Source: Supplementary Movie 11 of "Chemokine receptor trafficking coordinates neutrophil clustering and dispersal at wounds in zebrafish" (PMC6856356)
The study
The authors wound the ventral fin of living, anaesthetised zebrafish larvae 3 days after fertilization, film neutrophils, and test how the chemokine receptors Cxcr1 and Cxcr2 are handled inside these cells and what they do in migration.

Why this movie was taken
It tests the role of one chemokine, Cxcl8b, in the behaviour of an altered receptor. The larva lacks its own Cxcr2 (cxcr2 KO). Its neutrophils express Cxcr2-chim-FT, a Cxcr2 whose C-terminal tail is replaced by that of Cxcr1, under the neutrophil lyz promoter. It was injected with a morpholino (MO) to knock down Cxcl8b. Single panel. Green is superfolder GFP fused to the receptor, so it shows where the receptor is in each cell; it is quenched in acidic compartments. The tagRFP part of the tag is not shown. W = wound. The movie begins 40 min post wound (mpw); the printed "40 mpw" is the same in the first and last frames. Frames are 60 s apart; 18 frames, so about 17 min if each is one time point. Scale bar 25 µm.

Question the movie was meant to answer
With Cxcl8b knocked down, where is the chimeric receptor within neutrophils near the wound, and how do these cells move over time?

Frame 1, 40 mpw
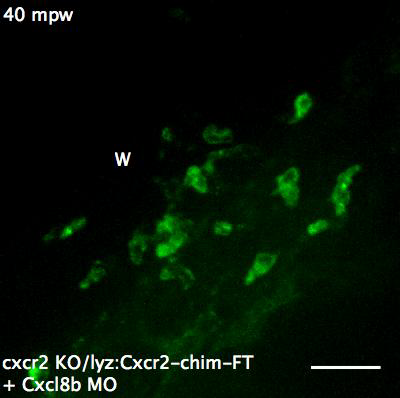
Neutrophils have gathered in the ventral fin 40 minutes after wounding, about a dozen or more lying at the wound margin and in the tissue behind it. Normally, damaged tissue releases attractants, including Cxcl8 chemokines, which neutrophils sense through the G-protein-coupled receptors Cxcr1 and Cxcr2. Ligand binding polarises the cell, but also leads to phosphorylation of the receptor's C-terminal tail, arrestin binding and endocytosis, so the tail helps set how long a cell keeps sensing. Here the only Cxcr2 is a chimera with the Cxcr1 tail, and Cxcl8b is knocked down. If Cxcl8b drives its internalisation, more receptor should stay at the surface.

At this moment the receptor is distributed unevenly among cells. Several, including the tailed cell furthest up the fin and the bean-shaped one near the wound, have sfGFP along their outline around a darker interior, consistent with receptor at the plasma membrane; the dark core is probably partly nucleus. Others are more filled or patchy, suggesting an internal pool as well, though overlapping cells blur this. Because sfGFP is quenched in acidic compartments, receptor in late endosomes or lysosomes would be under-reported. Elongated, tapering shapes suggest polarised, motile cells, and some touch in a small group near the wound, but one frame cannot show direction.

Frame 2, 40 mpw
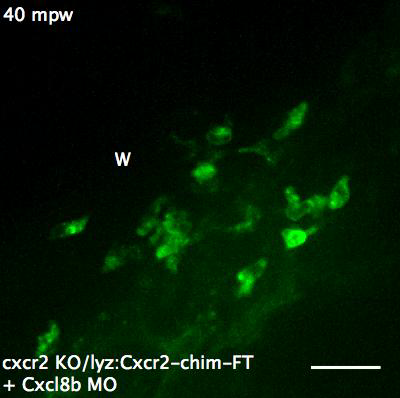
The neutrophils keep crawling and changing shape with Cxcl8b knocked down, so their motility machinery does not depend on that ligand alone. Behind the wound, what is probably the same small oval cell has moved roughly 8-9 µm wound-ward and now has a broad front and a narrow trailing tail, the shape expected when actin pushes the front and myosin contracts the rear. The cell furthest up the fin has stretched out, while the cluster near the wound stays in place and looks larger, perhaps by gaining neighbours. Movement is therefore mixed, and remaining cues such as Cxcl8a or non-chemokine signals could guide it. Large shape changes make several identities uncertain.

Chimeric receptor still outlines some cells, including the rightmost one, so surface receptor has not been broadly lost. Others hold bright patches, which could be internal receptor or folded membrane. The tailed cell's brightness probably reflects rounding or focus as much as more receptor.

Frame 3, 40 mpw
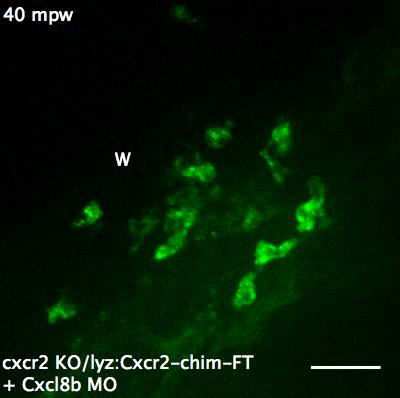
Several neutrophils are migrating toward the wound, so neither Cxcl8b at normal levels nor native Cxcr2 seems necessary for directed movement here. The tailed cell has advanced about 11-12 µm, its broad end leading and a thick rear joined by a narrow waist. This suggests actin-driven extension at the front, with the rear being drawn in by myosin. The two cells on the other flank of the group have also moved wound-ward, by roughly 8-11 µm, and a cell at the margin extends processes toward the wound. The chimera, Cxcr1 or other receptors could be guiding them. Movement is not uniform: the outlined cell at the margin stays put, and the wound-side cluster has narrowed, perhaps as members leave or shift depth.

Chimeric receptor still rims several cells, including a hollow extension from the now compact rear group, consistent with retained surface receptor. The tailed cell now has a darker interior, supporting rounding or focus as the cause of its earlier brightness. Bright patches persist where cells overlap, so internalisation cannot be excluded.

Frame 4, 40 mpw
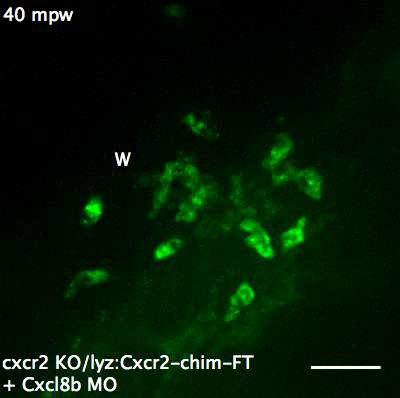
The neutrophils keep repolarising and changing neighbours, so loss of Cxcl8b has not arrested them. The cell furthest along the margin makes the clearest wound-ward run: it has moved about 18 µm and ended roughly 16 µm nearer the wound, with a bright broad front and a thin trailing tail, as expected if it still senses a wound cue. Cxcl8a is a candidate, since in other zebrafish work its knockdown lowered neutrophil numbers at the injury (PMC5470028). Other paths are less straight: the tailed cell has turned and lengthened, probably into the two-lobed body just wound-ward. The compact rear group has split into at least two cells, so the hollow extension noted earlier was probably a separate neutrophil. Near the wound, the cluster has loosened into an arch, leaving a compact oval cell apart, which suggests transient contacts, not stable aggregation.

Receptor still outlines several cells around dark interiors. The uppermost cell has stretched wound-ward, its brighter front and faint rear rim perhaps reflecting membrane folds or focus. The rounded cell nearest the wound is more filled, so some internal receptor remains possible.

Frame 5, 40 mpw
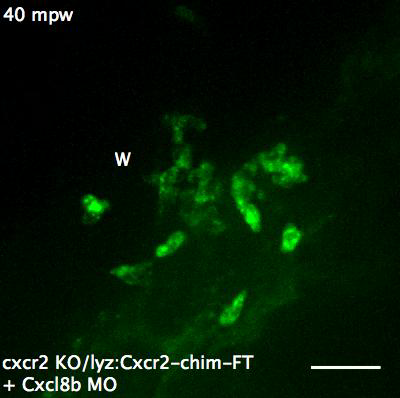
The neutrophils keep crawling and remodelling their contacts with Cxcl8b knocked down. The margin cell has advanced another 13-14 µm but has turned across its earlier wound-ward path, toward the main group, ending only about 2 µm nearer the wound. Its faint broad front and bright pointed rear show that it stayed polarised while its heading changed, so a cue from the gathered cells, or random steering, may now outweigh the wound cue. The lowest cell has shifted its body into what was a thin process, leaving a tapered rear; that process was probably its leading edge, and it is not heading straight for the wound. The rear cells have drawn back together, supporting transient contacts, while the two-lobed body now continues wound-ward as a long streak, either one stretched cell or two in file. Near the wound, the arch has broken into thin, faint extensions, probably through spreading or a change in depth.

The compact cell behind the group has retracted its tail and shows receptor rimming a dark centre, as does the oval cell, consistent with retained surface receptor. The rounded cell nearest the wound only changes shape and keeps bright patches, so internal receptor or folded membrane remains possible there.

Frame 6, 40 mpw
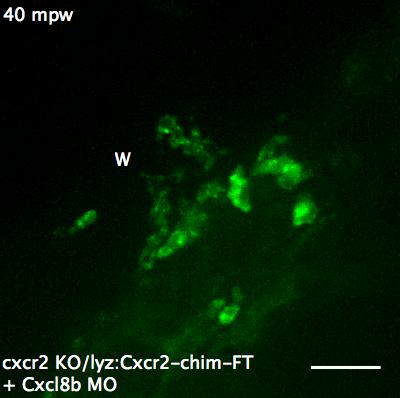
The neutrophils continue cycles of protrusion and rear retraction with Cxcl8b knocked down, now with more turning than uniform advance. The long streak has shortened to a dense body, mainly because its rear has drawn forward about 7 µm, which favours one stretched cell, although a faint patch on its wound side could be a second. The compact cell behind the group has moved 10-11 µm along the rear group's flank, not straight at the wound. The lowest cell stays near its place but has put out two lobes, probably competing actin-driven fronts. The margin cell has probably merged visually with the faint cells beside the oval cell. The rounded cell nearest the wound has become a rod with a faint process, so it is motile after all.

Receptor outlines the lowest cell and forms lacy, partly ring-like patterns in the thin cells near the wound, consistent with membrane receptor. The compact cell now looks filled, probably from folding or rounding, but transient internal receptor remains possible.

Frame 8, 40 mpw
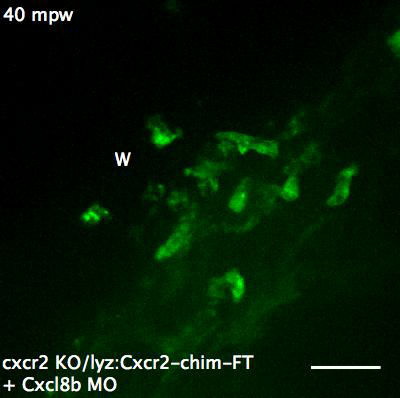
With Cxcl8b knocked down, the neutrophils are still motile but move in several directions at once rather than converging on the wound. The compact cell behind the group has stretched out and moved about 16 µm away from the wound. It could be searching at random, or it could be starting to move away because attractants are weak or it responds to them less; one short run cannot separate these. The lowest cell does the opposite: one of its competing lobes became the front and carried the body about 10 µm toward the group, leaving it bent into a horseshoe. At the wound edge, thin lacy cells have given way to one compact bright neutrophil. The rod-shaped cell has shortened and lost its process, and another neutrophil has come into view far along the fin.

The compact cell was outlined by receptor again as it moved, so its filled look was probably rounding or membrane folding. The dense body also opened into a bright hollow outline before its identity was lost among elongated neighbours, again supporting surface receptor. Cells nearest the wound keep bright patches, so some internal receptor remains possible there.

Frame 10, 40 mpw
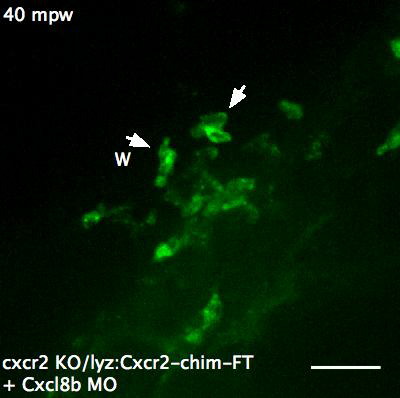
The neutrophils are still moving in opposing directions with Cxcl8b knocked down: the run away from the wound persists in one cell, while others regroup. The compact cell has travelled about another 24 µm up the fin over two steps, making its outward movement more than a brief turn, though random search could still produce it. The lowest cell has reversed and moved about 16 µm away from the group, so its earlier heading was not sustained. Meanwhile a rear cell has probably moved wound-ward to join the central group.

The two arrowed sites show a mixed receptor distribution. The elongated body along the margin has shifted about 9 µm wound-ward and become two hollow outlines, either two cells or one folded one, with receptor around dark centres but also an intense patch where the outlines meet. The neutrophil beside the wound has stretched along it; receptor follows its edges, yet the brightest signal fills the middle of the body. The simplest reading is that some chimera has been internalised while some stays at the membrane, which would mean that a remaining ligand, perhaps Cxcl8a or leftover Cxcl8b, still engages it. Folded or overlapping membrane could add to the bright patches, so the share that is internal cannot be read from this frame.

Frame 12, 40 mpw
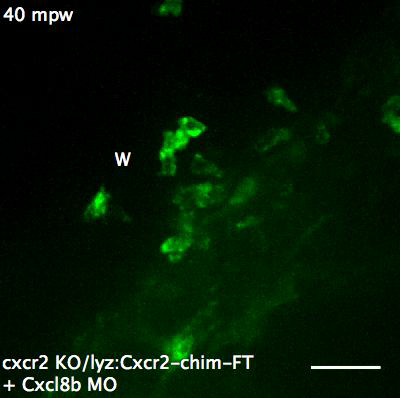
The neutrophils link into a chain at the wound edge with Cxcl8b knocked down, although others still move elsewhere. The two hollow outlines have moved roughly 9-10 µm wound-ward and extended toward the neutrophil already there, forming a chain beside the wound. They could be following the same remaining attractant, or contact with, or signals from, that cell could draw them in. The neutrophil further up the margin leads with a broad end and trails a tapered rear, moving slightly wound-ward, while the central group has loosened into separate cells. The lowest cell moves another 13 µm or so away from the group, so its reversal has persisted. At the fin's far side two cells have become one visible ring, so I can no longer follow the outward-moving cell.

Receptor rims dark centres at both ends of the chain, supporting residual surface receptor at the wound, but the middle of the chain is filled and brightest, so internal receptor or stacked membrane lies there too. A neutrophil below the central group briefly rounded into a bright ball, then reopened with a receptor rim, so rounding can mimic internalisation.

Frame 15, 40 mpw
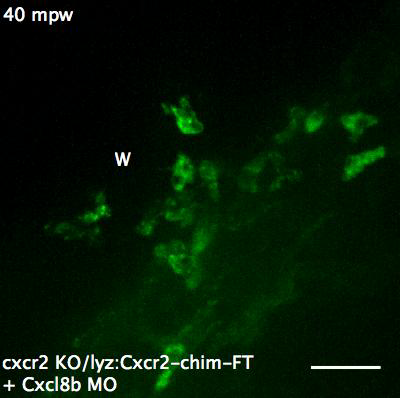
The neutrophil chain beside the wound has come apart, so cells can reach the wound edge without normal Cxcl8b, but their contacts there are brief. The chain first parted, its members stretched back toward each other, then separated into an upper cell with thin processes and a lower compact one, a passing arrangement rather than a stable cluster. New arrivals continue, though: the far-side neutrophil has moved about 12 µm wound-ward, and a second has come into view behind it. Either could be the earlier outward-moving cell turned back, but identity was lost. The lowest cell has extended another 10-12 µm away from the group, so attraction is not uniform.

Receptor still rims dark centres in both separated wound-edge cells and in a neutrophil below the central group, supporting surface retention. The neutrophil furthest into the wound area has spread into a thin, patchy form, possibly two cells, so folded membrane or internal receptor both remain possible.

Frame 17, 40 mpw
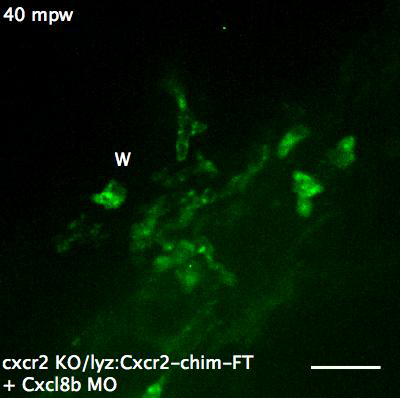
The neutrophils on the far side are moving wound-ward again with Cxcl8b knocked down, while those at the wound edge begin to move off. The far-side cell that came into view last has travelled about 23 µm over two steps, slowing in the second and becoming lobed, while two neighbours have moved roughly 11 µm. A thin, faint cell ahead stretches along a similar path. Their parallel headings favour a shared remaining cue, or a common tissue route, over independent random search. The lowest neutrophil has drawn in its rear and is leaving the field, so not every cell responds alike.

Beside the wound, the two separated cells have reconnected into a narrow column, but this is not regrouping in place: its wound-side end has drawn back about 10 µm and its other end has stretched outward, thin and blurring, so the pair is moving away from the wound. Further into the wound area, a compact bright cell has advanced about 7 µm toward the wound and is now distinct from a faint patchy one, supporting two cells there.

Receptor still rims the column's lower, hollow end, so departing cells keep some surface receptor. The advancing cells look more filled, so some internal receptor remains possible.

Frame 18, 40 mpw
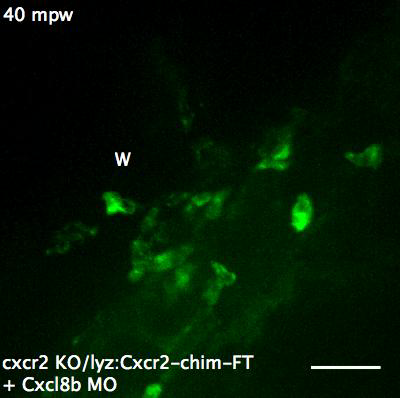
The neutrophils that had linked beside the wound have now largely left it: the column is gone from the wound edge, leaving only faint remnants further out, continued by a blurred streak pointing away from the wound. Following its outward stretch in the previous frame, this fits dispersal away from the wound and out of the focal depth better than loss of receptor. The shared wound-ward advance has also broken up. The lobed far-side cell that had covered the most ground has drawn into a compact oval and shifted about 8 µm along the fin, no nearer the wound. Its neighbour continues wound-ward by about 7 µm and now has a forked body, possibly competing actin-driven fronts, although overlap with a second cell could look similar. The rearmost cell has shifted about 8 µm away, leaving a narrow process pointing wound-ward that could be its tail or a new front. The faint streak has disappeared, perhaps by drawing into the central group.

Receptor outlines the patchy wound-area cell as a thin lace and rims a hollow extension of its bright neighbour, favouring surface or folded membrane there. The oval cell has one intensely bright end, which could be folded membrane or an internal pool.

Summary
Neutrophils reach damaged fin by sensing attractants, polarising, pushing an actin-rich front forward and drawing in the rear. Normally, ligand binding can also trigger receptor internalisation through the receptor's tail. Here neutrophils had already gathered near the wound at 40 mpw, and with Cxcl8b knocked down they kept crawling for the roughly 17 min filmed (minutes assume 60 s per frame; the printed clock does not advance). In the first minutes several moved wound-ward, about 7-18 µm between frames, while neighbours touched and parted. Near the middle, headings diverged: one cell ran away from the wound and the lowest cell reversed. Later, cells formed a chain beside the wound, which broke up, briefly re-formed as a column, then stretched outward and left the wound edge by the end. Several far-side cells shared a short wound-ward advance before that heading also broke up. Receptor repeatedly outlined dark cell interiors, although many cells also held bright internal-looking patches.

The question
The chimeric receptor has a mixed distribution near the wound: part rims the cells, and part lies in bright patches that are probably internalised receptor, with some folded membrane. The first frame shows outlined cells; the arrowed cells show both patterns, matching the study's legend, which reads them as internalisation with residual membrane receptor. The cells stay motile, often wound-ward, but form no stable cluster, and the wound-edge cells disperse at the end. The study's companion movie of the chimera without this knockdown behaves differently: by 40 mpw its neutrophils are packed into a cluster that stays at the wound. There, the area covered by cells near the wound overlaps itself by about 80% after 1 min and 45-60% after 10 min; here by about 30-50% and 10-30%. This supports Cxcl8b helping to hold chimera cells at the wound, while not being needed for all internalisation. It is one larva each, and knockdown efficiency is not shown. Receptor in acidic compartments is under-reported, and I could not measure the surface share reliably because cell depth and overlap blur it.

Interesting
1. Filled, bright neutrophils reopened into rimmed ones within about a minute or two. Rounding or membrane folding could mimic internalisation, though rapid recycling is possible. Confidence is moderate. A second membrane marker, tagRFP and fast volumetric imaging would separate these.

2. Neutrophils formed arches, chains and columns that quickly broke up. In other zebrafish wounds, clustering neutrophils make LTB4 and spread a calcium alarm by contact (PMC7372224). Contacts as brief as these may not sustain that relay if Cxcl8b normally prolongs them; this is a guess, while the transient contacts are fairly certain. Imaging calcium and contact lifetimes with and without Cxcl8b, and with LTB4 synthesis blocked, would test it.

3. One neutrophil ran roughly 40 µm away from the wound in about four minutes, while others approached. This could be early reverse migration or random search; in another zebrafish study, departure from wounds was better described by random movement than by repulsion (PMC3413999). Confidence in the outward run is moderate, but in its cause low, because identity was later lost. Photoconverting single neutrophils and tracking them for hours, with and without Cxcl8b, would distinguish these.

